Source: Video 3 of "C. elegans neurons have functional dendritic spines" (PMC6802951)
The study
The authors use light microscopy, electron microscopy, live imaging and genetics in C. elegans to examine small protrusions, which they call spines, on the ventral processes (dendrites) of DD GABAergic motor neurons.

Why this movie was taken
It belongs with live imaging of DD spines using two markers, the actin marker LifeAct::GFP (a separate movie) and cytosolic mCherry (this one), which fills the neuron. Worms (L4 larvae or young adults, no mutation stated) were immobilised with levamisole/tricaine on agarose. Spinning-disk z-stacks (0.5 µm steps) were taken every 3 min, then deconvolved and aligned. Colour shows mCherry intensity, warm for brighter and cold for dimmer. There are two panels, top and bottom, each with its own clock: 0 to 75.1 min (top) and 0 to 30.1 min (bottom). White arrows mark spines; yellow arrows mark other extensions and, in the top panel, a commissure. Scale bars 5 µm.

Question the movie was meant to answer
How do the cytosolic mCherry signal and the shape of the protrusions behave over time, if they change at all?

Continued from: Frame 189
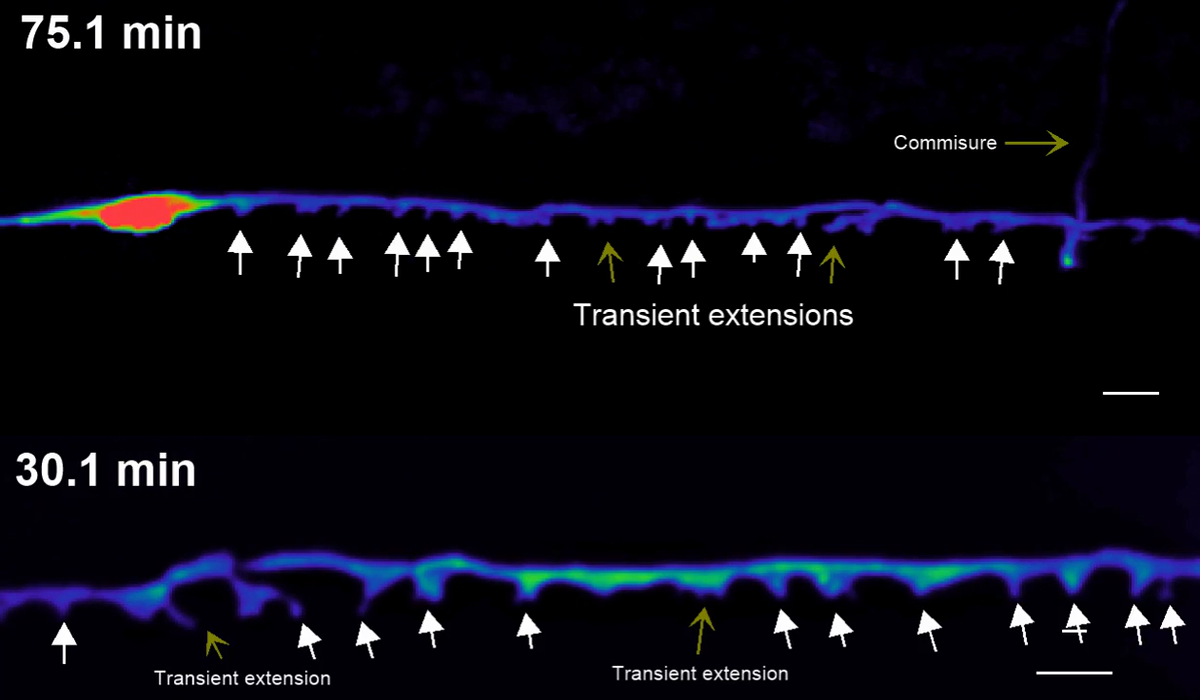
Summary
DD motor neurons in the ventral cord probably use dendritic spines to meet cholinergic presynaptic partners, as other work suggests (PMC6057746), then relay the signal through a commissure to dorsal GABA release sites. Cytosolic mCherry reports how much cytoplasm each part holds. Both dendrites kept their spines: all 13 arrowed sites in the upper neuron carried a protrusion at 0 min and from 36 to 75 min, with nothing shown between 0 and 36 min, and all 12 in the lower neuron persisted for 30 min.

A few finer processes changed faster. The upper extension nearer the commissure was short at 36 min, reached about 1 µm further toward the soma at 39 min, shortened by 42 min, and regrew at 66 min, staying about 0.7 to 0.9 µm longer to the end. Short processes at the other marked site lengthened slightly at the same two times. A further process rose on the opposite side of the dendrite at 54 min and shrank away by 66 min. In the lower neuron, a process in the middle of the dendrite was out only at 18 min. A faint stub at the bend grew from about 1.5 to 3.3 µm between 18 and 21 min, filled by 24 min, drew back by about 0.8 µm at 27 min and regrew at 30 min. Stabilised spines and filopodium-like probes thus seem to share one dendrite, probably with different actin stability and adhesion.

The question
The movie answers this partly. Spine shape and position are largely stable, clearest when 0 min is compared with 75.1 min (upper) and 30.1 min (lower). Spine mCherry is broadly steady on the display scale, with local exceptions. One broad lower spine brightens by about 30% at 15 min and is back near its earlier level by 21 min; another brightens by about a fifth at 21 min and stays so. In the upper neuron, a compact bright spot sits in the second spine from the soma at 51 min and at the base of the third from 54 to 66 min. These values come from display colours, not raw intensities. Other extensions change within one or two 3-min intervals, best seen at 36 to 42 min (upper) and 18 to 30 min (lower). Two processes, at 18 min (lower) and 54 min (upper), appear and are lost, so "transient" covers full loss as well as changing length. Two immobilised animals cannot establish turnover over hours, though other work found L4 spines stable over 1 to 2 hours (PMC8827443).

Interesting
1. The upper extension seems to regrow from its old base in the same direction (39 min, then 66 to 75 min). The base may keep actin nucleators or follow a local guide. Fine processes at the other marked site lengthened at the same two times, so a focus shift may contribute. My confidence is moderate. Two-colour LifeAct and mCherry imaging at 10 s intervals with finer z-steps, and with Arp2/3 inhibition, would test this.

2. The upper neuron's mCherry-rich spot appears to move about 2.7 µm away from the soma between 51 and 54 min, rest at a spine base for 12 min, then vanish by 69 min. It may be a transported organelle, perhaps a lysosome that has taken up mCherry; two unrelated spots are possible. Confidence is moderate that it is real, low for its identity. A lysosome marker imaged every few seconds would test this.

3. The lower shaft, 5 to 6 µm from the new extension, dims slightly at 24 and 27 min and by about half at 30 min. Local cytoskeletal rearrangement, anaesthetic stress or tilt out of focus could cause this; the nearby bend shifted by about 0.3 µm at 21 min. Confidence is low. A membrane and a microtubule marker, and repeats with drug-free immobilisation, would distinguish these.

